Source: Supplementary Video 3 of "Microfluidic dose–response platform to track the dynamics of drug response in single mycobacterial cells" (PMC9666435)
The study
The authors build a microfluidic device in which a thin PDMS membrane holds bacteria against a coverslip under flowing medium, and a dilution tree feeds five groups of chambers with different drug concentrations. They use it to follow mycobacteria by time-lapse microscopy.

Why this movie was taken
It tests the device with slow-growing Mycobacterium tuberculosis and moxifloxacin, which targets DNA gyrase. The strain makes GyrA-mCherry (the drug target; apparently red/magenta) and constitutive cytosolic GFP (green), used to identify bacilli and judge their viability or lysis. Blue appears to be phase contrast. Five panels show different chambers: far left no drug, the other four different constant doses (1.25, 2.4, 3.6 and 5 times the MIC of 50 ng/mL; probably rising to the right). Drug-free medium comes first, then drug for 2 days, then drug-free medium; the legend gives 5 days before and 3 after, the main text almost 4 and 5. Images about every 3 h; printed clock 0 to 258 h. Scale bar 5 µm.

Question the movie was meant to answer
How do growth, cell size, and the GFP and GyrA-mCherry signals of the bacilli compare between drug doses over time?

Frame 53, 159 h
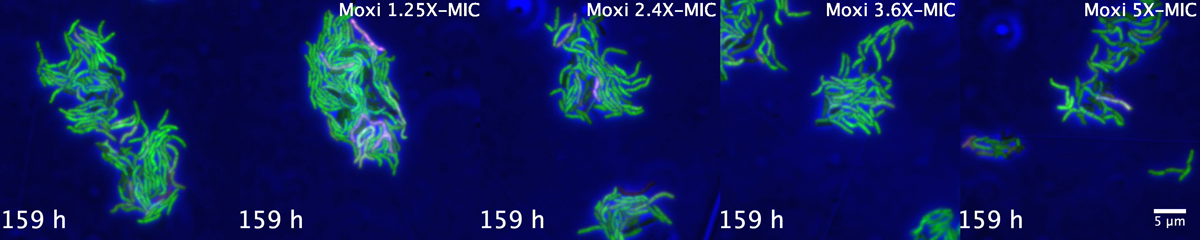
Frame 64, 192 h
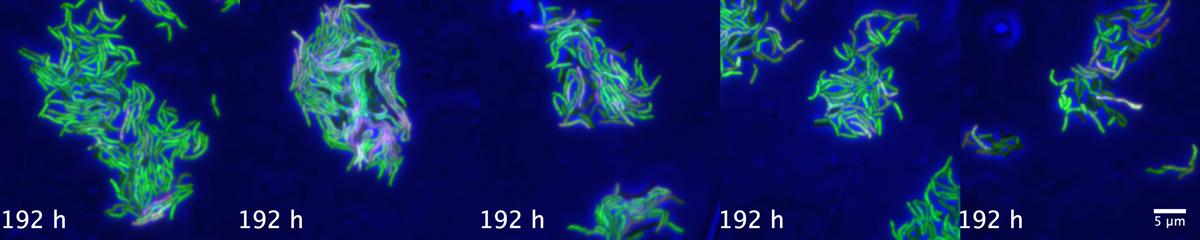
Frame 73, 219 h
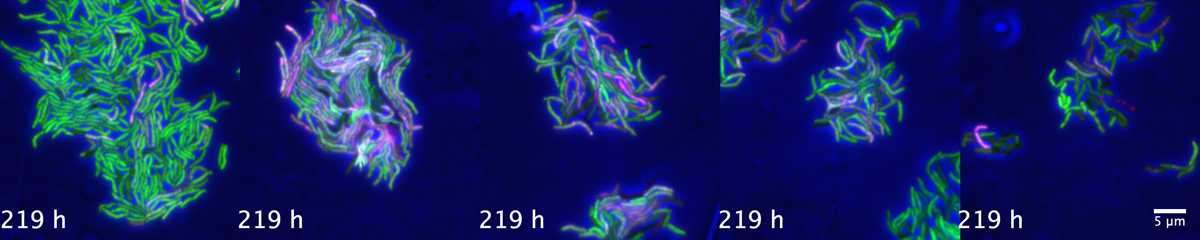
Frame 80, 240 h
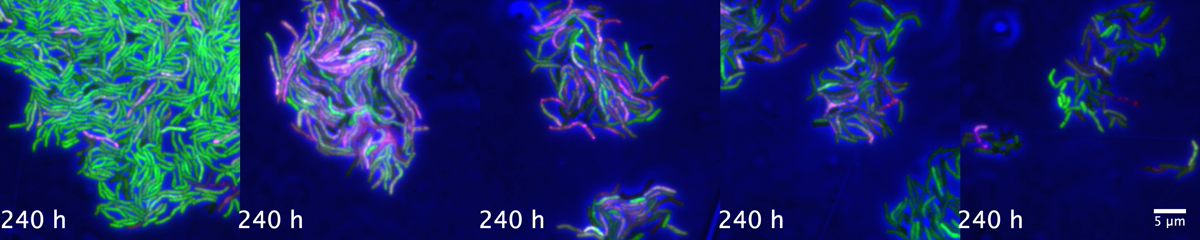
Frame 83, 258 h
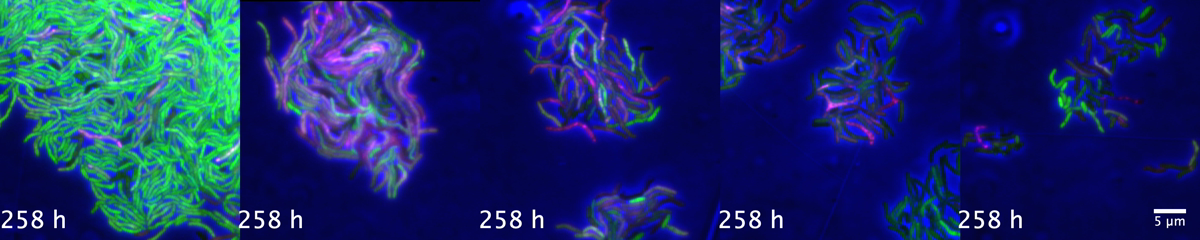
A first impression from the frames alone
GyrA-mCherry ends highest and rises longest at the lowest moxifloxacin dose, and peaks earlier at higher doses. Frames: after the dose labels disappear (183 h), nearly the whole 1.25x cluster becomes mCherry-rich and stays so to 258 h. The 2.4x rise is patchier. At 3.6x and 5x the signal is weaker and fades along with GFP. Established: DNA relaxation can raise gyrase expression in mycobacteria, and fluoroquinolones can kill less efficiently when protein synthesis is blocked. Inference: lightly damaged bacilli may stay able to make the drug target for days, while heavily damaged ones lose synthesis or leak. The amount of target could then report remaining biosynthetic ability rather than damage. Caveats: the 1.25x cluster was largest, probably the most overlapped, and already the most mCherry-rich before drug.

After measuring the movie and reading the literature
Drug target stays high longest at lowest dose
After two days of moxifloxacin, the one visible cluster of tuberculosis bacteria given the weakest dose ended with the brightest signal from the drug's own target and kept gaining it longest, a pattern that the paper's supplement already plots.

Moxifloxacin poisons DNA gyrase. GyrA here carries a red tag, so the movie shows how much drug target the bacilli hold. The first reader saw most target, for longest, at the lowest dose.

Two limits come first. The tests that would show cause (translation block, gyrA mRNA, a second red protein) cannot be run on a movie. And the baseline test went partly against the claim: relative to its own pre-drug red, the single 1.25x cluster rises 2.5-fold, while one of two 2.4x clusters rises 2.85-fold. Highest at the lowest dose holds for brightness, not reliably for fold change.

Timing is firmer. Total red peaks at 246 h at 1.25x, 228 and 222 h at 2.4x, 216 and 213 h at 3.6x, and 192, 195 and 216 h at 5x. Seven of eight clusters follow the dose order. Brightness ends at 79, 52, 35 and 26 from low to high dose. All five clusters at 1.25-3.6x gain red per area faster than untreated bacilli just after washout; none of three at 5x does. One green colony without mCherry stays dark in red as its GFP halves, so dying cells are not simply glowing.

These results fit extra target production that lasts longer in less-damaged cells. They do not prove it. Constitutive GFP falls while red rises, so red cannot simply gauge remaining protein synthesis; a longer-lived red fusion is a serious rival. GyrA rises when gyrase is inhibited in M. smegmatis, which makes induction plausible.

The finding is in the paper. Supplementary Fig. 6c plots colony red at every dose from two experiments: sustained at 1.25x, rising then falling at 2.4x and 3.6x, flat then falling at 5x. Untreated colonies end highest of all there. Fig. 5h gives the end-point ranking in single cells.

One detail is worth a specialist's glance. The text says only the lowest dose raised GyrA-mCherry. That is right for the end points, but all four clusters at 2.4x and 3.6x in the movie, and the authors' own mean curves, rise before they fall. What is called inhibition may be an induction that ends early. Video 2, in M. smegmatis, does not follow the ranking, so nothing here extends beyond this M. tuberculosis experiment.

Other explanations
1. Protein stability and reduced dilution (about 25%). For: GFP falls while red persists. Against: total red climbs, and 5 of 5 clusters at 1.25-3.6x gain red per area at 2-4 times the untreated rate. Not tested: no turnover data, and slow mCherry maturation could contribute.

2. Cluster thickness or starting brightness as the cause of the ranking (about 15%). For: the 1.25x cluster is largest and reddest beforehand, and own-baseline normalisation lets one 2.4x cluster match or pass it. Against: edge band still puts 1.25x highest; timing does not depend on brightness scale; GFP falls.

3. Paper's reading, induction only at 1.25x and inhibition above (about 8%). For: Fig. 5h end points in single cells. Against: 4 of 4 clusters at 2.4x and 3.6x rise before falling, as in Supplementary Fig. 6c.

4. Display scaling, bleed-through or autofluorescence (about 2%). Against: one red-negative colony stays flat; little saturation. Display gamma is unknown.

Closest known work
Nearest: PMC9666435 (source, opened) plots the same dose-ordered curves in Supplementary Fig. 6c and end points in Fig. 5h. Left as new: only the reading that the high-dose endpoint drop follows a short-lived rise.

PMC4770202 (opened): novobiocin raises GyrA in M. smegmatis (relaxation-stimulated transcription). Same direction; different drug, species and time scale.

PMC6170449 (opened): in E. coli, ciprofloxacin stimulates a gyrA-promoter reporter, falling off at higher concentration in one strain. Similar dose shape; no washout, not mycobacteria; without the neighbouring promoter the low-dose effect was not significant.

PMC7911356 (opened): moxifloxacin induces recA in M. tuberculosis, maximal at 2x MIC and 16 h, back to control by 48 h. Near-MIC optimum; SOS genes, not gyrase protein after washout.

PMC11099131 (opened): moxifloxacin raises RecA-GFP; no GyrA level in the passages returned.

PMC6443821 (abstract only): gyrase depletion in M. tuberculosis activates SOS.

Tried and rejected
Mask threshold: four values tried; total-red timing is stable, late mean red at high dose is not. Bleed-through or autofluorescence: rejected on one mCherry-negative colony. Saturation: negligible. Duplicate frames: none; step at frame 43 to 44 is the label appearing. Own-baseline normalisation: went partly against the ranking. GFP as a matching readout of synthesis: it falls while red rises, so the simple version fails. No single-cell tracking was done in crowded clusters, so all counts are clusters.

